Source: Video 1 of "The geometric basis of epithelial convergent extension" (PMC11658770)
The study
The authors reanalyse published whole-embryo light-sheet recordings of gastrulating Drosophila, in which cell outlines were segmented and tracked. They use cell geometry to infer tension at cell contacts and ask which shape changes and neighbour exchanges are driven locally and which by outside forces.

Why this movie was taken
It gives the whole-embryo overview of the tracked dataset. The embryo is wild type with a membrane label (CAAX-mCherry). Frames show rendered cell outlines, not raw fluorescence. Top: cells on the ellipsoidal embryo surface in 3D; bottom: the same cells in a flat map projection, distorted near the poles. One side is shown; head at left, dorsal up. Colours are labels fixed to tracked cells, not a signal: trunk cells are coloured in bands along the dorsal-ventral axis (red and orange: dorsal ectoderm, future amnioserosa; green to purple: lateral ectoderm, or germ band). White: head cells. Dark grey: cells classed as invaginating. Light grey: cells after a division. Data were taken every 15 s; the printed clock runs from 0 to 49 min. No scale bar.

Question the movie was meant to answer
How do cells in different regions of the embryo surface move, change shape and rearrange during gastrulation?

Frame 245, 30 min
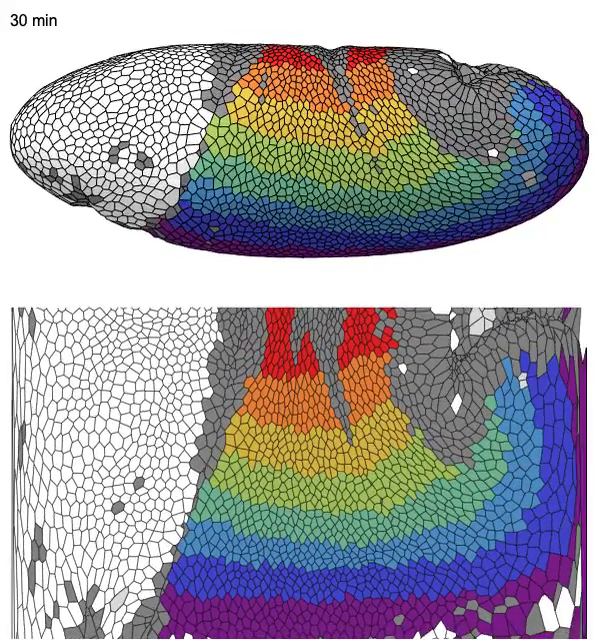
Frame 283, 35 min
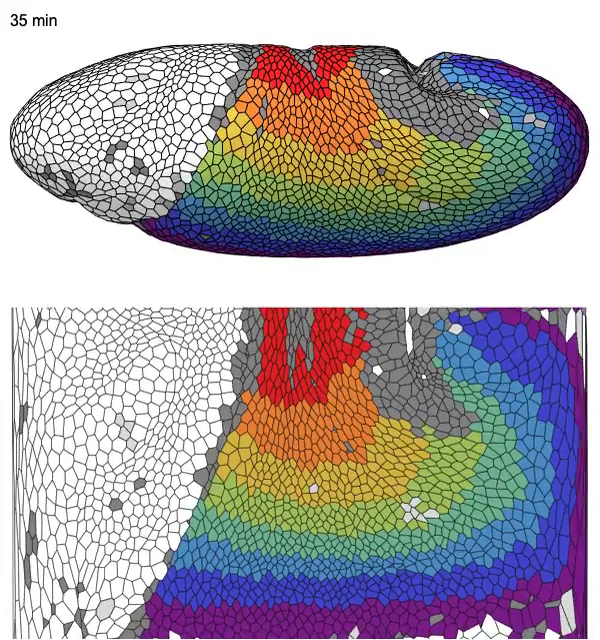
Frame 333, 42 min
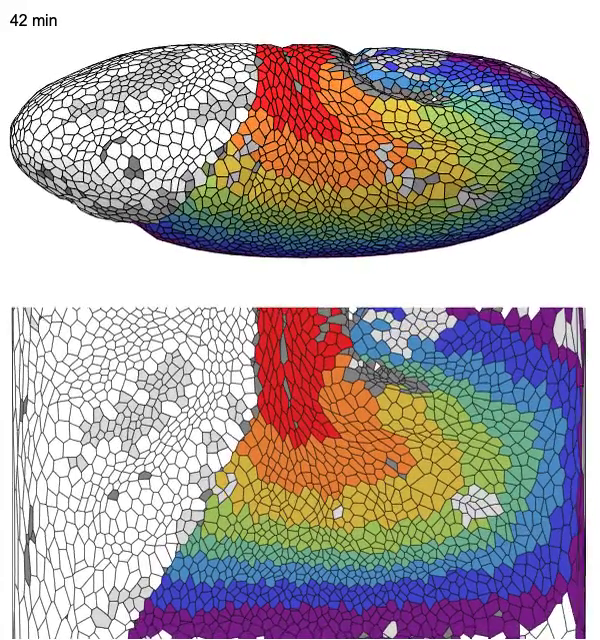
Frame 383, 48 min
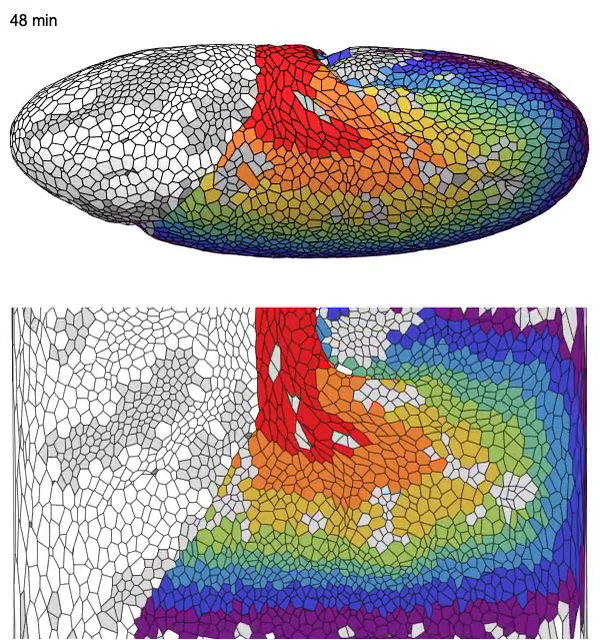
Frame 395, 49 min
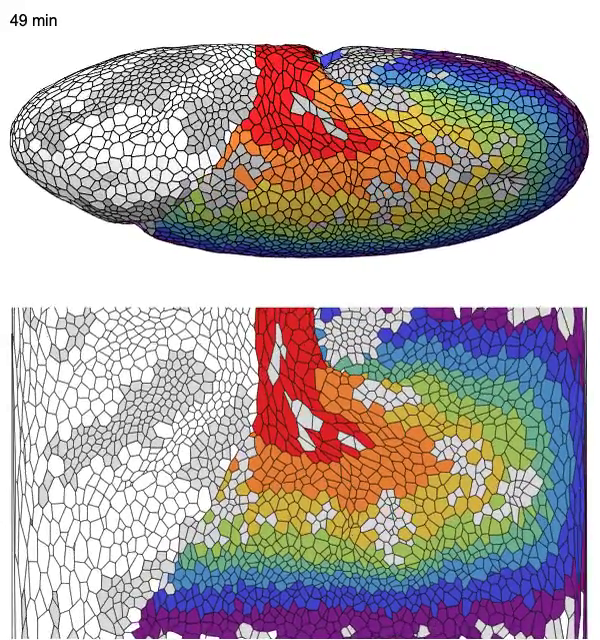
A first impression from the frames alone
A local patch of crowded, narrow cells forms below the closed tip of the transverse fold. Seen: from about 38 to 45 min, a group of dorsolateral cells becomes visibly smaller, closer packed and drawn out along the dorsal-ventral axis, while cells of the same band further forward and rearward stay larger and rounder. The notes describe general rounding here and do not mention this patch. Inference: it could be a mechanical scar of the fold that closed nearby, head-tail compression between the cephalic furrow seam and the turning flank, or local apical constriction. A purely convergent flow would not obviously spare the neighbours in the same band.

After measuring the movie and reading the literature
Narrow fly cells left behind between enlarging neighbours
In the flank of one fly embryo, a thin strip of about nine cells looks squeezed late in gastrulation, but tracking shows these cells kept their size while cells behind them enlarged, and they did not come from beside the fold the first reader suspected; why the neighbours enlarge is not proven.

What failed first: the movie cannot show mitosis directly, and a strip-against-flank comparison of divisions found no difference (2 of 15 against 8 of 34 cells, p=0.70). The cause of the pattern therefore remains an inference. The data come from one side of one wild-type embryo (N=1).

What is seen: late in germ band extension a group of nine yellow-coded dorsolateral cells stands out as narrow along the head-tail axis. Narrow and wide cells are spatially mixed at frames 199-304, sort into clusters from frame 319, and the nine-cell group is beyond chance at frames 334, 349 and 361. It lies mid-laterally, where the map is nearly undistorted. A simpler shuffle along distance from the fold did not reach significance.

The account of its origin is wrong. Eleven tracked strip cells keep their area (55 px2 at frame 271, 56 at 334, 61 at 361) and width, and were already elongated in the dorsal-ventral direction at frame 211. Cells just behind them roughly doubled in area and became nearly round. The strip appears by contrast, not by crowding.

The link to the transverse fold also fails. All nine narrowest cells at frame 334 started 36-54 px, about five to eight cells, in front of the fold line. The 12 and 9 cells bordering the fold enlarged instead. Apical constriction is disfavoured by the constant area, and a band-wide squeeze by the constant width.

Why do the neighbours enlarge? Preparation for the first division after the blastoderm is the likeliest reason: 9 of 23 enlarged cells later divided against 0 of 43 others, and none of the nine narrowest cells was scored as dividing. Yet 17 cells tracked to the end without dividing also grew, so flattening or a different fate remains a serious rival at about one in four.

The source paper draws these cells in Fig. 1A. Its 50 min elongation map has an uncommented short streak at the matching place, perhaps on both sides, judged by eye. The passages read do not discuss it. The nearest opened work, PMC11165716, already describes cells enlarging before division in this tissue while a neighbouring domain is compressed. What is left is a place and a time in one embryo. Imaging chromatin and both sides in several embryos would decide whether the strip is reproducible and whether its neighbours are entering mitosis.

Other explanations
1. Enlargement by regional flattening or a different cell fate, without mitosis (about 28%). For: growth of 17 cells not seen to divide; strip and flank division rates do not differ. Against: 9 of 9 local dividers came from the enlarged cells. No fate marker.
2. Head-tail compression between cephalic furrow and flank (about 8%). Against: strip AP width constant at 6.0-6.3 px over frames 271-361, and cells on both sides grow. A local push that merely prevents relaxation is possible and untested.
3. Mechanical scar of the closed fold (about 3%). Against: nine of nine narrowest cells began 36-54 px from the fold; true fold neighbours, 12 anterior and 9 posterior, enlarge. Distance from the fold correlates negatively with area (rho -0.33), opposite to a narrow scar. The needed mutant without the fold is not available.
4. Local apical constriction (about 3%). Against: no area loss (11 cells, p=0.70). No myosin data, so weak activity is not excluded.
5. Projection or segmentation artefact (about 3%). Against: mid-lateral position, curvature corrected, clustering absent at frames 199-304 with the same method.

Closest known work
PMC11165716 (passages read) is nearest: in live Drosophila trunk ectoderm, cells enlarge from about 12 min before cytokinesis, and expansion of the early-dividing dorsal domain goes with area loss and AP elongation of neighbouring cells. Same: enlarging, dividing trunk cells beside narrower ones. Different: there the border runs along DV position and the neighbours lose area; here narrow and wide cells alternate along AP and the strip loses none.
PMC12527948 (passages read): mitotic cells more than double apical area and compress non-dividing neighbours, at the head-trunk boundary in cephalic furrow mutants, ending in folds.
PMC12527943 (passages read): about 1.9-fold expansion of dividing cells in the Chironomus head.
PMC8675927 (abstract only): model of dorsal fold formation; no later scar in the abstract.
Left as new: only the place and timing of one strip in one embryo.

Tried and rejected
Fine watershed over-segmented, replaced by edge merging. Overlap tracking lost too many cells, replaced by flow-predicted matching; even so 28 of 107 yellow-band cells have an unknown end. One-dimensional shuffle: no significant extremum (p=0.40, 0.28). Two-dimensional clustering did detect the strip and was negative at frames 199-304. Strip as a non-dividing group: tested and not supported (p=0.70). Division as the sole cause of enlargement: not supported, since 17 cells tracked to the end without dividing also grew.

